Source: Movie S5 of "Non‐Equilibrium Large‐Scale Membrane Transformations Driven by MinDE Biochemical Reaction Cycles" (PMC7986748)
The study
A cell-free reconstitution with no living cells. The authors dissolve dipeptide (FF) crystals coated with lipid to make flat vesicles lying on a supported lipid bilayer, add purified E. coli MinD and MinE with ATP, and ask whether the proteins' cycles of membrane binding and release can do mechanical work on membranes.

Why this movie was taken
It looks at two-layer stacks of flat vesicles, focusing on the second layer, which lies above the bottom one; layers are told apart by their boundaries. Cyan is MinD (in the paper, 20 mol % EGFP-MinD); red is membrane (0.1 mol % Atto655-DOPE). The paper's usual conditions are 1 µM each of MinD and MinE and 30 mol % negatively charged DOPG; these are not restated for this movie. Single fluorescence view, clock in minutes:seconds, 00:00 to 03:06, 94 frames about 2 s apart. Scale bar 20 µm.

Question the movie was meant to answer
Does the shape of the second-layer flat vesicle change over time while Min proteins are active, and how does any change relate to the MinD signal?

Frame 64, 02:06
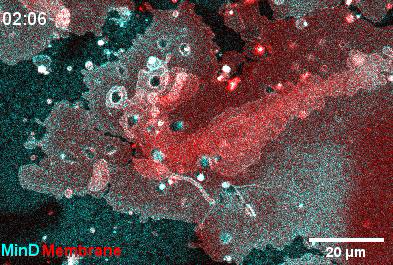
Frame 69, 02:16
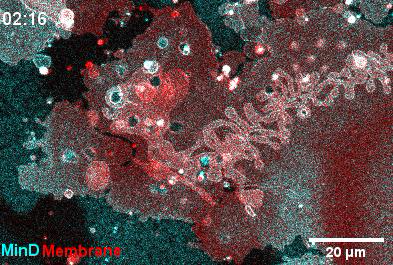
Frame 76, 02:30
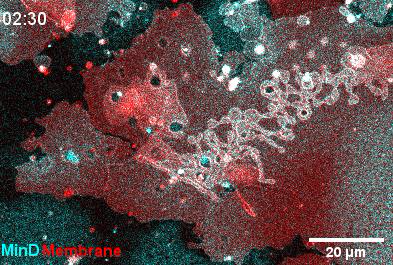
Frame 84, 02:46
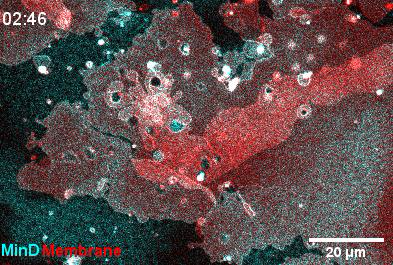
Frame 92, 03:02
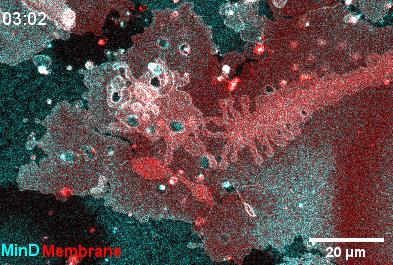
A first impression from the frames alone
Folding begins as a closely spaced finger instability at the rim, after MinD rises on the still-smooth sheet. Seen: MinD rises across the smooth sheet, then small scallops appear on both margins and lengthen into fingers while a flat core persists and is consumed. The fourth fold repeats this from its cleft-facing end. Established: a flat vesicle has its strongest curvature at its rim. Inference: bound protein may lower the bending cost of the rim, so that its length grows at nearly constant area, and spacing may be set by bending, tension and volume. A selected wavelength would give a mechanical readout of protein-induced curvature.

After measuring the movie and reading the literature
Membrane sheet edge frays into fingers with MinD
As the protein MinD builds up on one flat membrane sheet, its smooth edge breaks into small lobes that lengthen into tubes in all four folds seen, and smooths again when MinD leaves; the paper already reports rim-first tube formation, and a preferred finger spacing is not shown.

What would settle the cause (mutants, osmolarity, adhesion, subsecond imaging) cannot be run on these movies, and the one refuting test that could be run went partly against the reader: finger positions in folds three and four repeat beyond chance in 2 of 4 profiles (r 0.15-0.49), with bright attached bodies unmasked. No characteristic spacing was shown either: 3-5 um depending on method, with regularity overlapping smoothed noise.

The observation itself stands. A flattened membrane sac lies on another while waves of the bacterial protein MinD pass. In 4 of 4 folds of this one sheet, lobes appear first at the margins, two by eye and two measured. In fold three the margins are smooth at frames 60-63, faintly scalloped at 64, toothed at 65, and drawn into tubes by 67 while a flat core shrinks. In fold four, lobes start at the cleft-facing end at frame 91 and spread rightwards. Local perimeter roughly doubles within three frames, though the measure is noisy. Drift is negligible and smooth frames give fewer peaks.

MinD begins to climb two to four seconds before clear teeth. Texture is flat while the MinD:membrane display ratio is below about 0.45 and climbs above 0.5-0.6; correlation peaks at zero lag in 5 of 6 windows, although in fold four texture trails by 1-2.4 s in 4 of 4 windows. MinD amount is not the whole control: unfolding is smoother than folding at equal MinD, and the far right end stayed fairly smooth at high MinD in frames 61-64. Independence from the lower layer is unclear, since texture also followed MinD there in fold four (rho 0.56) but not in fold three (-0.10). Constant area is unproven, because the mask fills gaps.

One other movie can repeat it: S4 shows a ragged, weaker bottom-layer rim by eye. The protein-free movie keeps smooth rims. Three others cannot test it.

The paper already says MinD-ATP first deforms the rim into tubule-like structures, more strongly in the second layer, citing this movie; Figure S6 shows three of its frames, and Figure 2 plots area against MinD. Annexins A3 and A13 likewise break patch edges into many thin rolls (PMC6037701).

The rim-first event is seen; curvature as cause is likely but inferred, with adhesion or volume change, pinning and MinE all open. What remains new is a measured dependence of edge shape on MinD coverage in one sheet.

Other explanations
1. Loss of adhesion, or a changed area-to-volume ratio or tension, on MinD binding: sheet area in the window falls from 620 to 518 um2 over frames 58-65, before strong fingering; flow out of the window would do the same. About 40% likely to contribute; not separable here.
2. Pinning by fixed bodies or remnants of earlier tubes: 2 of 4 position profiles repeat beyond chance, and bright bodies sit on the upper margin. Many lower-margin fingers show no visible body. As sole cause about 10%; as a bias about 50%.
3. Viscous fingering as the core drains: lobes appear while area is nearly steady in fold 3 (519 to 518, frames 64-65) and fold 4 (526, frames 90-91). About 10%.
4. MinE or wave phase, rather than MinD amount, sets shape: fits the different unfolding curve; MinE not imaged. About 25% as contributor.
5. Artefact of focus, display or drift: negligible drift, same fingers in both channels, few peaks in smooth frames. Under 3%.

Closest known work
Nearest opened: PMC7986748 (source): the same rim-first, reversible tubulation in words and Figure 2; no spacing and no shape-versus-MinD curve for the second layer. Left as new: only the measured texture-MinD dependence, in one sheet.
PMC6037701 (opened): annexins A3 and A13 cause 'fragmented rolling' of membrane patches lying on another membrane, many thin rolls from the free edge, mainly perpendicular to it. Same: protein-induced, edge-initiated, multiple. Differs: true free edges, rolls not tubes, no oscillation.
PMC6823393 (opened): Min oscillations reversibly deform liposomes; no sheet rim or fingers in the passages read.
PMC7956631 (opened): theory of a critical concentration of curved inclusions for necklace protrusions; not a flat-sheet rim.
PMC10203436, PMC3299685, PMC7659017 (abstracts only): curved-protein protrusions; rims of double-membrane sheets; reaction-diffusion coupled to shape.

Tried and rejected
Contour tracking around an opened core ran over finger webs; spacing medians 2.4-4.6 um. Margin kymographs were contaminated by bright bodies. Masked bodies with scanned offsets gave about 4-5 um, regularity depending on offset. Filled-mask area rejected as proof of constant area. A fixed MinD threshold rejected as sufficient (right end). A single-valued shape-MinD curve, kept in the first draft, is withdrawn: unfolding is smoother at equal MinD. Position repeat with bright bodies masked was not run. The last search was refused, allowance used up.

